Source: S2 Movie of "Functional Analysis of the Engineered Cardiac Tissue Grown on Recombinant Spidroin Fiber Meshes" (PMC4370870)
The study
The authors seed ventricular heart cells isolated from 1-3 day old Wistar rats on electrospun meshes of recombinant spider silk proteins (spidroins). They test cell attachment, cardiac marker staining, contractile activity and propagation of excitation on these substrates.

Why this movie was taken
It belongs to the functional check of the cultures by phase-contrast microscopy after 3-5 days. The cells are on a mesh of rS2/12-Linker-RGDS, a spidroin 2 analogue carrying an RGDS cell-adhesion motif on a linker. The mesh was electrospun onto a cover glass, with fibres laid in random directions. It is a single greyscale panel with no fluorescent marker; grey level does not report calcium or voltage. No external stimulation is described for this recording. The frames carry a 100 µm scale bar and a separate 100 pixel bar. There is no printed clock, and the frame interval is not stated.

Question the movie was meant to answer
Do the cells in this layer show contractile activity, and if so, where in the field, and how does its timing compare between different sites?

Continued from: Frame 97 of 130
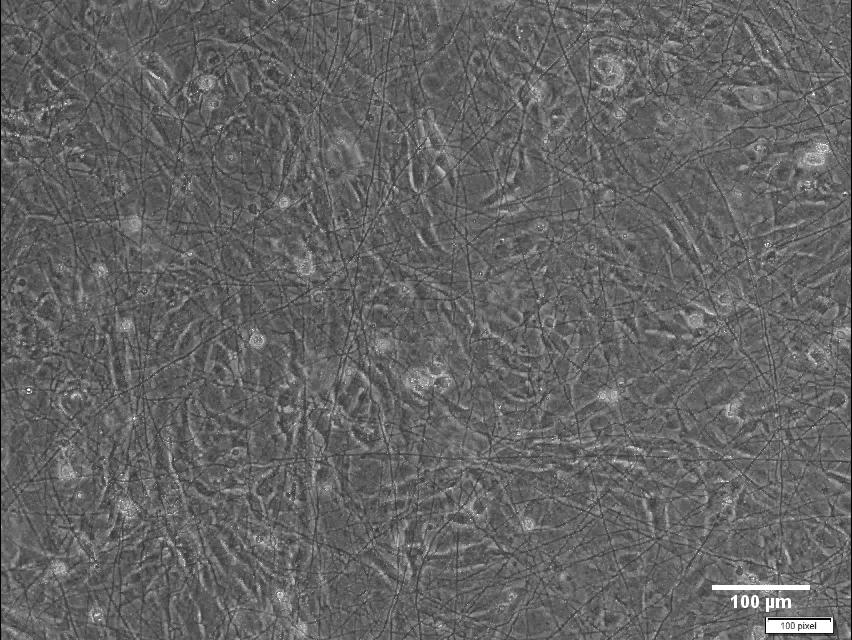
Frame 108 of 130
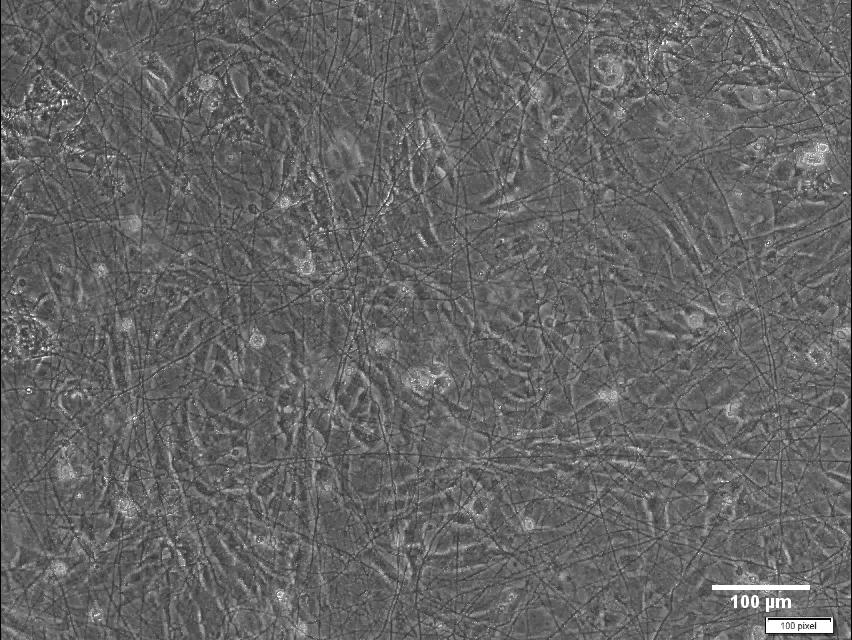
The layer begins a second widespread contraction, this time without a lead from the long bundle. No local twitches are resolved from about frame 97 to 106, so the cells fall unusually quiet first. At frame 108 the group near the opposite upper corner and a compact group lower along that margin already reach about half of their response, and the large upper-margin group, elongated cells in the upper middle and cells toward the upper far margin reach about a quarter. The bundle, the cells beside the irregular refractile cell and the lower groups are still at rest.

The return of groups that contracted in the first shared beat favours real shared excitation. Its first visible site has changed, from the bundle and its far margin to the opposite upper corner, so the bundle does not drive every shared beat. Excitation may have begun in that corner or outside the field and is probably passing through gap junctions; coinciding pacemakers remain possible. Fibres crossing the first groups are already pulled by 1 to 2 µm, while those around the bundle have not moved.

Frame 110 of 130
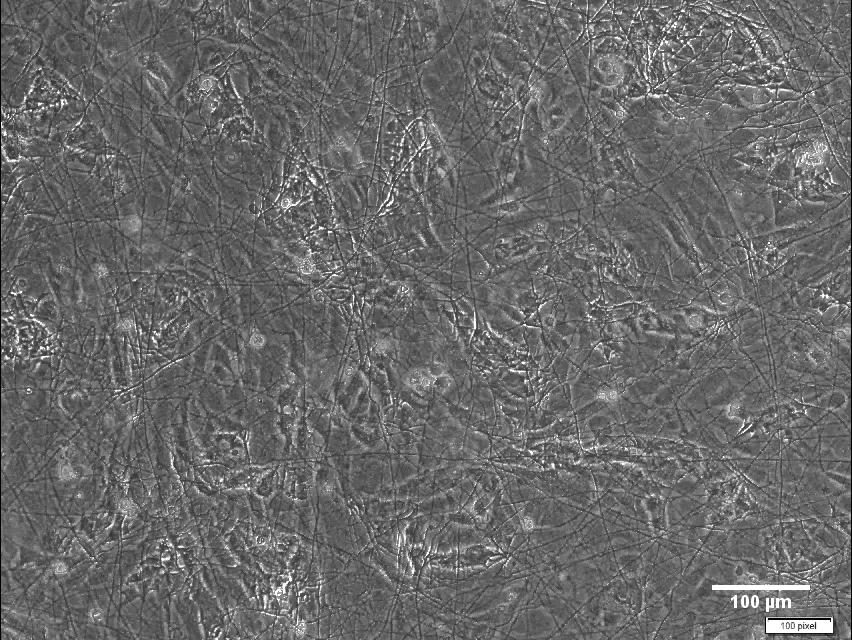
The second shared beat sweeps through nearly the same groups as the first, but in a different order. Cells near the opposite upper corner and along the upper side lead. By frame 109 the curved cells above the long bundle's near end and the compact lower-margin group pass half of their response, while the bundle, the fan-shaped cells and the lower groups near the far end are only starting. By frame 110 these late groups are strongly active too.

Onset follows a smooth trend across the field, from the opposite upper corner toward the lower margin and the bundle's far end, advancing very roughly 0.4 mm per frame. A trend of this kind is expected of excitation passed from cell to cell through gap junctions, and independent pacemakers would be unlikely to line up so well. It remains a mechanical front, since groups may differ in how quickly they shorten.

The bundle can therefore follow a beat begun elsewhere, and a single fixed pacemaker becomes less likely. Contracting groups drag the crossing fibres by 2 to 3 µm, while rounded cells over flat patches barely move.

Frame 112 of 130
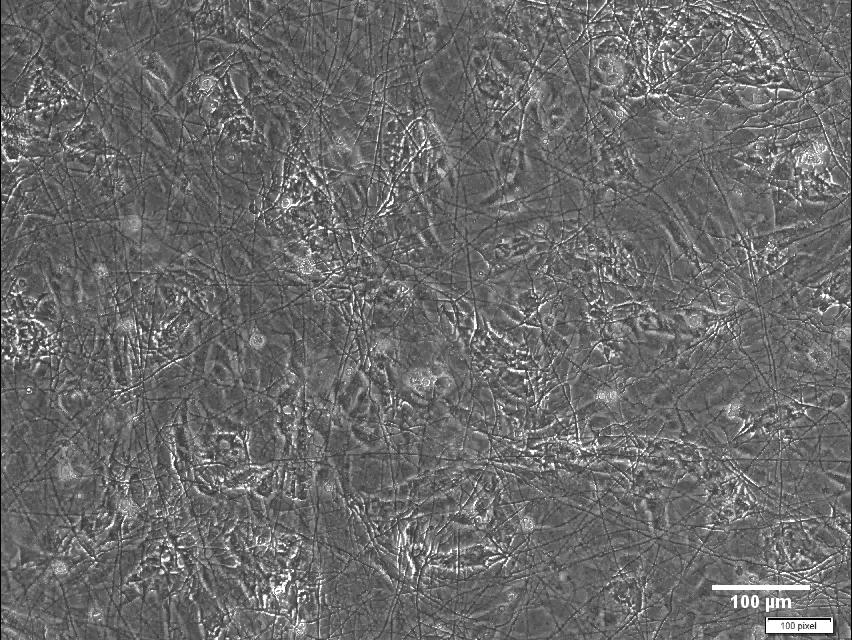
The second shared beat is reaching its peak, with the long bundle and groups around its far end completing their contraction last. At frame 111 the bundle strengthens along its length, and the fan-shaped cells below its far end and the cells beside the irregular refractile cell tighten. By frame 112 these are close to full contraction, and a group just beyond them, toward the field's margin, catches up. The upper-margin group and the curved cells stay contracted, so early and late groups now overlap and none clearly relaxes.

Those early groups have been active since about frames 108 and 109, and holding while the bundle catches up suggests that tension outlasts the spread in onset. That is expected if calcium stays bound to troponin long enough to bridge small delays. The bundle's late strengthening supports its being recruited this time, probably through gap junctions, although slower shortening could add to the delay.

Fibres are pulled by about 3.5 µm in the upper-margin group and 4.4 µm in the lower-margin group, much as in the first beat, so cells shorten against a mesh that gives rather than one held rigid.

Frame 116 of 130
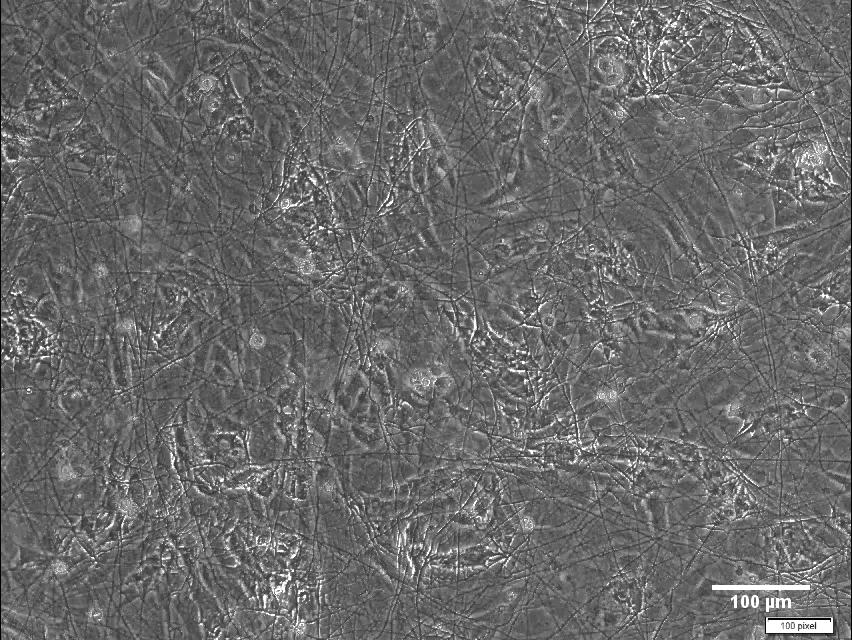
The second shared beat peaks at about frame 113 and begins an uneven relaxation. The group nearest the opposite upper corner, among the first to contract, relaxes first: it falls to about three-quarters of its response at frame 114 and two-fifths by frame 116. The parallel elongated cells on that side follow, losing about two-fifths by frame 116. The long bundle weakens by about a quarter in its near part, and the cells beside the irregular refractile cell similarly. The curved cells above the near end and the upper- and lower-margin groups stay tense, and the compact cluster at the margin below the fading corner group loses only a little.

The corner and upper-margin groups both contracted early, yet one recovers first and the other stays contracted, as in the first beat. That weakens activation time as the explanation and favours a local property such as the speed of calcium removal or a different mechanical load. Fibres around the fading corner begin to return toward rest, while those in the tense groups remain displaced by about 3 to 4.5 µm.

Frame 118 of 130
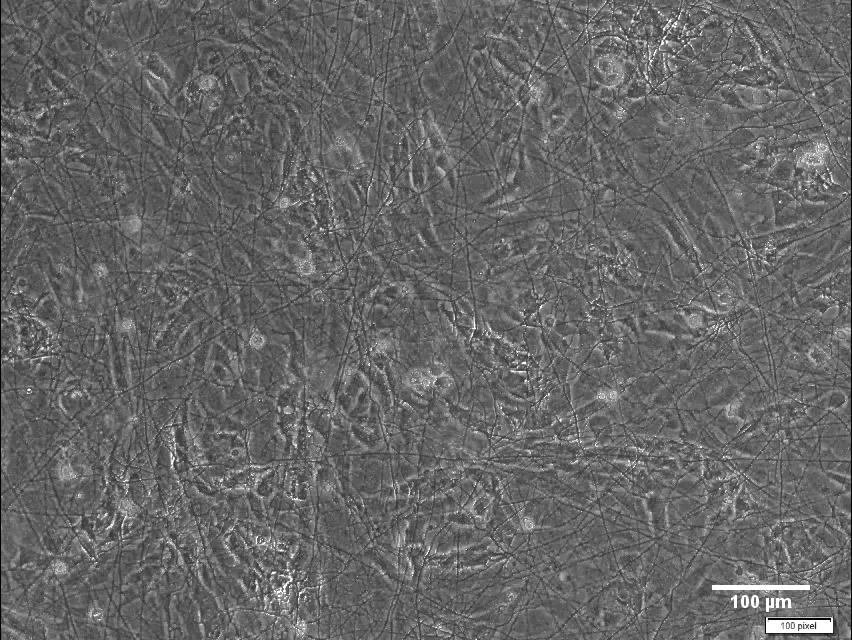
The layer now relaxes across all of its contracting groups, as the second shared beat moves into its main recovery. The decline already continues at frame 117, and frame 118 brings the largest drop, seen in nearly every group at once. The near and middle parts of the long bundle, the fan-shaped cells below its far end and the upper group at the far-end margin fall to about a third or less; the curved cells keep about two-thirds. The large upper-margin group and the compact lower-margin group keep about six- and seven-tenths.

The same margin groups held on longest in the first beat, and the same kind of abrupt step occurred in it. The repeated order supports lasting local differences in calcium removal or mechanical load. Groups stay beyond half contraction for about nine frames in both beats, although the order of recruitment differed, so duration probably depends more on the myocytes' own excitation and calcium handling than on where the beat starts. The one-frame drop may include lost time between frames. Fibres recoil with the cells, in the upper-margin group from about 3.1 to 2.2 µm.

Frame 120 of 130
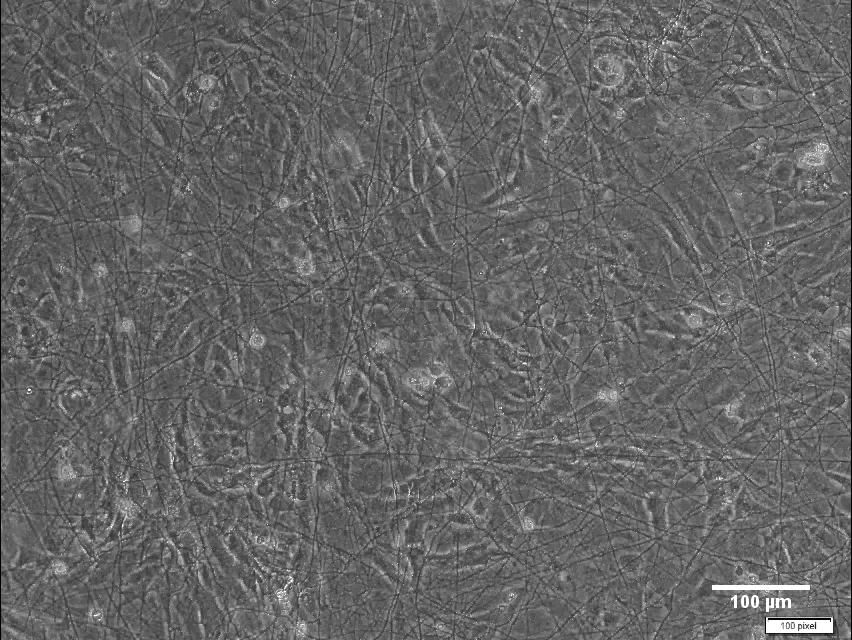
The layer relaxes toward rest as the second shared beat ends, and again the recovery is graded. The near part of the long bundle and the group below that end are almost recovered by frame 120, while the curved cells above that end still keep about a quarter of their response. The large upper-margin group and the compact lower-margin group fall through frame 119 to roughly a quarter and a third. Cells toward the lower margin beyond the near end are slowest, holding about two-fifths, so several groups have yet to finish.

The layer reaches this state about twelve frames after widespread onset, as in the first beat, although recruitment began elsewhere. That similarity suggests a fairly fixed contraction cycle, probably set by action potential duration and calcium removal, with the late groups slowed by local calcium handling or load.

Fibres follow the cells back: in the upper- and lower-margin groups they are now about 1.1 to 1.3 µm from rest, after 3.5 and 4.6 µm at the peak. Falling tension therefore does produce a visible elastic recoil of the cells and mesh together.

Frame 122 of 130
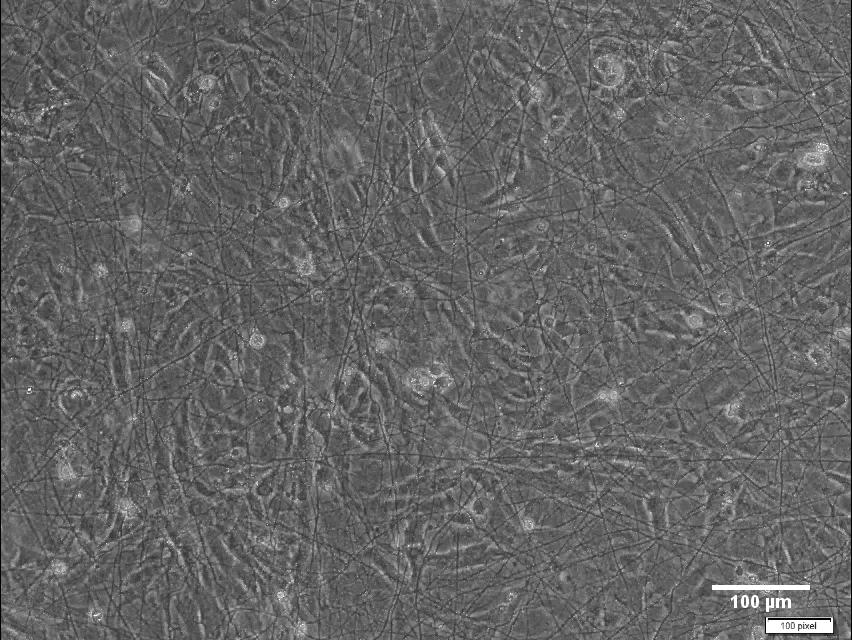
The last contracted groups now relax, and the second shared beat ends almost everywhere. The large upper-margin group and the compact lower-margin group lose most of their remaining response at frame 121 and are below a tenth by frame 122, and the curved cells finish with them. The elongated cells well beyond the long bundle's near end decline over the same two steps but still hold about a fifth, as they did at this stage of the first beat.

These groups also finished last in the first beat, and both beats take about fourteen frames from widespread onset to near-rest. Because recruitment order differed, late relaxation probably reflects lasting local properties, such as slower calcium removal or a different mechanical load. Cells at the margin on the upper side, beyond the bundle's near end, still keep some texture, so recovery there may be incomplete, though it could be resting structure. Fibres in the late groups return to within about 0.6 µm of rest, so the mesh recovers elastically. The two shared onsets lie about 59 frames apart, but one interval cannot establish a rhythm.

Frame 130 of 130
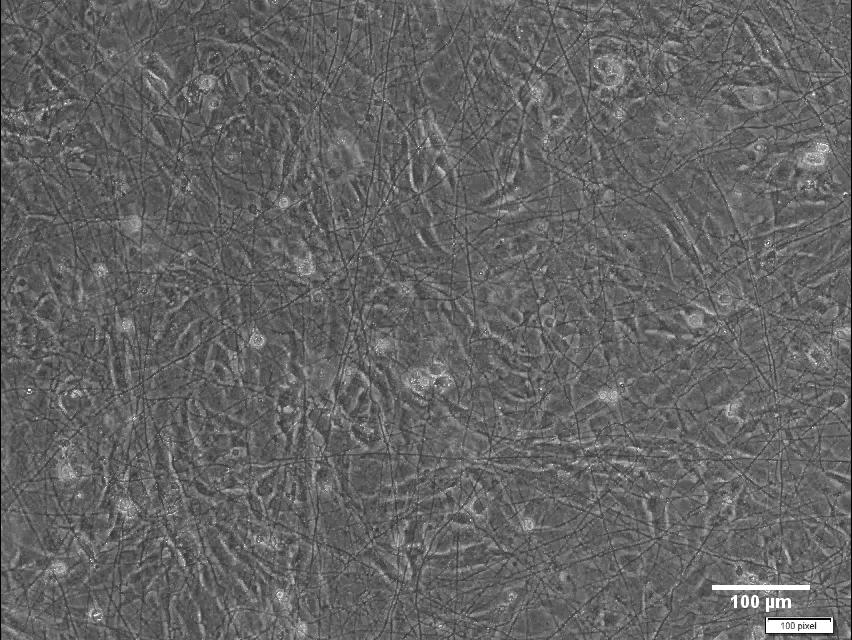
The layer rests after its second shared beat, and local twitches resume as the recording ends. A pair of upright cells below the long bundle deforms around frames 126 to 129, at the site that acted near frames 23 and 76. At frame 130 about 100 µm of the bundle's middle begins to change, along with a separate patch toward its far end, so the bundle is probably starting another response; no recovery is recorded to confirm it. One small sharpened spot in the bundle persists through these frames and is more likely a lasting shift of material than a twitch. The curved cells and the upper- and lower-margin groups stay at rest.

Cells at the upper margin beyond the near end keep their texture throughout, which looks like resting structure rather than incomplete relaxation.

Overall, the movie supports two kinds of contraction: two beats shared across many groups, with variable onset order and repeated late relaxation at the same sites, and small local twitches at scattered cells, out of step with one another. Gap-junction coupling is probable for the first and calcium waves are possible for the second, but neither is tested here.

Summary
The layer contracts in two ways: two beats shared by many groups across the field, and small twitches of single cells or short stretches between them. In cardiomyocytes, depolarisation admits calcium, the sarcoplasmic reticulum releases more, and sarcomeres shorten until calcium is removed; here only the mechanical result is visible. The edges that brighten mark places where cells and fibres have moved, and the display appears to exaggerate this, so brightness does not measure force.

The first shared beat starts at frame 49 in the long bundle and nearby far-margin groups, peaks near 54 and recovers by about 64. The second starts at frame 108 near the opposite upper corner, peaks near 113 and recovers by about 123. Nearly the same groups contract by nearly the same amount both times. They carry the fibres with them by typically 1 to 3 µm, up to about 4.5 µm, and cells and mesh spring back together. Flat patches and the rounded cells over them hardly move. Local twitches cover tens of micrometres, occur in the bundle near frames 28, 44, 74 and 89, and also appear in the upper middle, the upper margin, the curved cells and elsewhere.

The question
The movie answers this largely. Contractile activity is clear: groups across most of the field displace together and return. Active sites include the long bundle, the curved cells above its near end, the fan-shaped cells, the corner group and the upper- and lower-margin groups. Within each beat, half-contraction is reached over about two frames across sites. In the first beat the bundle and far margin lead and the lower groups beyond its near end come last; in the second, onset runs smoothly from the opposite upper corner to the lower margin and far end. Half-contraction lasts about nine frames in both. Without a frame interval, rate and conduction speed cannot be given; 59 frames between two shared onsets cannot establish a rhythm. Gap junctions probably link the groups, but this movie cannot show them.

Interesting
Single cells and short stretches twitch between beats, out of step, and some deformations creep along by only a few micrometres per frame, while the second beat crosses about 0.4 mm per frame. Travelling calcium release inside cells would fit; asynchronous waves of this kind occur in rat trabeculae treated with isoproterenol and caffeine, where they can synchronise and trigger a propagated contraction (PMC6062622). Poorly coupled pacemaker cells are an alternative. Confidence in the twitches is high, in their cause moderate to low. Calcium and voltage imaging together would separate these.

The upper- and lower-margin groups relax among the last in both beats and the opposite corner group among the first, although onset order differs. Contraction duration at each site repeats closely between beats, while onset does not. This suggests lasting local differences in calcium removal or load. Confidence is moderate to high in the pattern, with only two beats. Calcium decay times, traction mapping and SERCA staining at the same sites would test the cause.

Contracting groups share beats across flat, quiet patches. Those patches may hold fibroblasts that conduct passively, weakly shortening myocytes, or thin myocyte bridges. The smooth onset in the second beat makes separate pacemakers less likely. I am sure of the pattern but not the cause. Troponin, vimentin and connexin 43 staining after voltage mapping would help, as would blocking gap junctions.

